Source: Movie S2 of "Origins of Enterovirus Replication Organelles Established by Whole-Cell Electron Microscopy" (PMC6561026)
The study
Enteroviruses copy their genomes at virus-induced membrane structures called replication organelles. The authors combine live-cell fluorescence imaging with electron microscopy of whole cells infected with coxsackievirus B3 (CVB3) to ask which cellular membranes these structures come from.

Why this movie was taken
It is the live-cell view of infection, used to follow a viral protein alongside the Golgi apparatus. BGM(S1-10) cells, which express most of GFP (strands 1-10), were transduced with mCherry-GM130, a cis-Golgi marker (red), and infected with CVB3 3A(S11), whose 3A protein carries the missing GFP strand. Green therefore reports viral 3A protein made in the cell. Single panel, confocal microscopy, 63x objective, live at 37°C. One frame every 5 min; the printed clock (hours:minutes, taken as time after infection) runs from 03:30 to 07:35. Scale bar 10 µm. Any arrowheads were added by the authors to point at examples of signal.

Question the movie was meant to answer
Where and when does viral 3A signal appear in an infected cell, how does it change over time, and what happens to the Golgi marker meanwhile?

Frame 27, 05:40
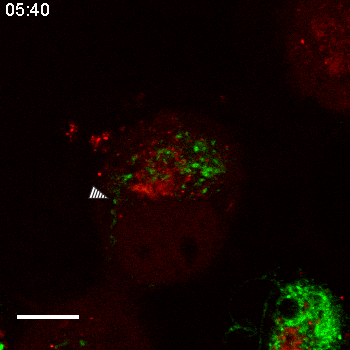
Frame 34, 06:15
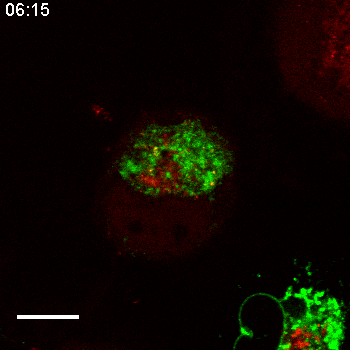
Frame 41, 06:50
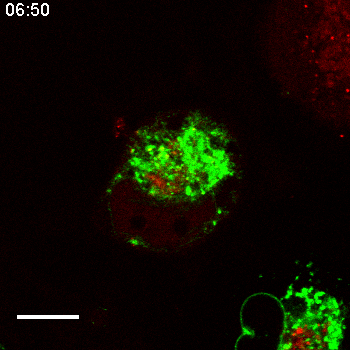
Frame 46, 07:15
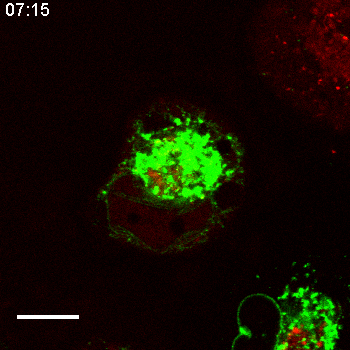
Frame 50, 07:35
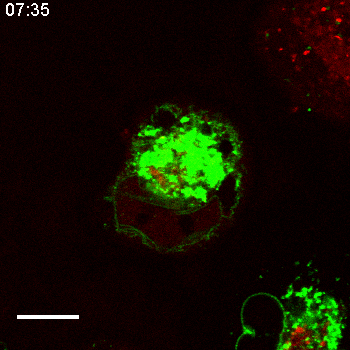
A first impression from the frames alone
3A reaches a nuclear-envelope-like rim and lines a fold beneath the replication mass. Seen: a broken 3A line starts at the nuclear edge around 06:10, and from about 06:35 a second line crosses the nucleus below the mass. By 07:05 the rim is complete, with striated haze between the crossing line and the mass, plus a transient hazy bulge at 07:20-07:30. The rim keeps brightening after the visible mass levels off. Known: the outer nuclear membrane is continuous with the ER. Inference: 3A spreads into the nuclear envelope late, perhaps once juxtanuclear sites are saturated, while the packed mass or cell rounding folds the nucleus. The background says nothing about a late envelope pool.

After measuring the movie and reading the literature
Late viral protein outlines the infected cell's nucleus
Late in coxsackievirus infection, a little of the viral membrane protein 3A becomes visible as a thin line around the nucleus and along a fold beside the main 3A mass, most simply because 3A also sits in the endoplasmic reticulum, which is continuous with the nuclear surface.

What cannot be tested comes first: this movie has no lamin or ER marker and one optical plane, so whether 3A is in the nuclear envelope or in ER lying on it is inferred, and the cause of the nuclear fold is untested.

What is seen is solid. Enteroviral 3A is a membrane protein. In the main cell a 3A rim shows as fragments at frames 33-36 and is nearly continuous by 44-50. On the left it lies within two pixels of the nuclear edge, found from red alone, in 15 of 18 frames; on the lower side no independent nuclear edge could be found, and the test failed there. The line crossing the nucleus is more informative. Along its left part the red that fills the nucleus falls to cytosolic level, with nucleus-like red on both sides, in 12 of 12 frames; moving the same path 8 or 12 pixels gives 0 of 12, although further moves run into dark nucleoli. A fold holding thin cytoplasm fits. Under the centre of the mass, haze may be a sloping nuclear face.

The pattern occurs in 2 of 2 strongly infected cells. In the second cell an outline and crossing line appear from frames 20-25, but it has no red nucleus, so its identity rests on shape. EM of one cell of another line at 6 h shows envelope folds beside the replication mass. Neither other movie shows late 3A.

The proposed timing mechanism is unresolved. Mass saturation is partly display clipping, from 1 to 2460 saturated pixels, and rim follows mass sum with r = 0.95. Yet the unclipped median of the mass also flattens while the left rim triples, which favours the first reader. Against this, the second cell's line peaks while its mass is unsaturated and still growing. Black-level clipping hides earlier faint signal. Pressure from the mass cannot be separated from cell rounding.

The source paper does not report a rim or fold in the text read or in Figs 1-4, S2 and S3. The nearest opened paper, on the same virus tag, says 3A finally fills the cytoplasm; its movies could not be viewed. Poliovirus RNA rings the envelope when membrane synthesis is blocked. What is left as new is modest: a late 3A outline of the nucleus and its fold, as expected of an ER-associated membrane protein at high level. I score it a new case of a known kind.

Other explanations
1. ER or thin cytoplasm pressed on the nucleus, not the envelope (about 40% as a contributor, 15% as the whole account). For: outer and double strands, lower rim unmatched. Against: thin rim on the left edge. Not resolvable here.
2. No true fold, only a sloping nuclear face cut obliquely (about 30% for the central haze, lower for the left line). For: haze between line and mass. Against: nucleus-like red on both sides of the left line.
3. Blur or bleed-through (<5%). Against: sharp lines, nuclear interior near zero, red falls where green rises.
4. Plasma membrane or its fold (<5% for the left rim and crossing line; about 10% for the mid-bottom rim, where green and cell border are within 0.5-6 px). Against: green is 3-13 px inside the cell border on the lower flanks.
5. A distinct late envelope pool, or spill after saturation (about 20%). For: late rise of rim relative to mass median in the main cell. Against: the second cell, r = 0.95 with the mass sum, and clipping at both display ends.

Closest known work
Nearest: PMC4935779 (passages opened). Same tagged virus, cells and Golgi marker; 3A-GFP finally occupies the entire cytoplasm until lysis. Left as new: a thin 3A rim at the nuclear edge and a 3A-lined line across the nucleus. Its figures and movies could not be viewed, so they may already show this.
PMC6128640 (passages opened): poliovirus dsRNA in a tight circle around the nuclear envelope in choline-starved HeLa cells, but in large perinuclear blobs with choline. Same: an enterovirus replication marker at the envelope. Differs: RNA not 3A, fixed cells, blocked membrane synthesis.
PMC8310216 (passages opened): review of nuclear pore damage by picornaviruses; nothing there on 3A at the envelope or on folds.
PMC9243388 (not opened, abstract): nuclear folds as a general phenomenon.

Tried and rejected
Blur and bleed-through: rejected by profiles, red dip and shifted controls. Repeated frames: none, smallest mean frame difference 3.4. My first view that the mass plateau is only clipping was too strong: the unclipped median flattens too. Automated edge finding failed at the lower side and ray tracing had a contaminated control. Registration was jittery, so averages are illustrations only. Whether the fold precedes 3A labelling could not be dated from the noisy red channel. Ten searches found no report of live 3A on the nuclear envelope; they cover open-access titles and abstracts only.

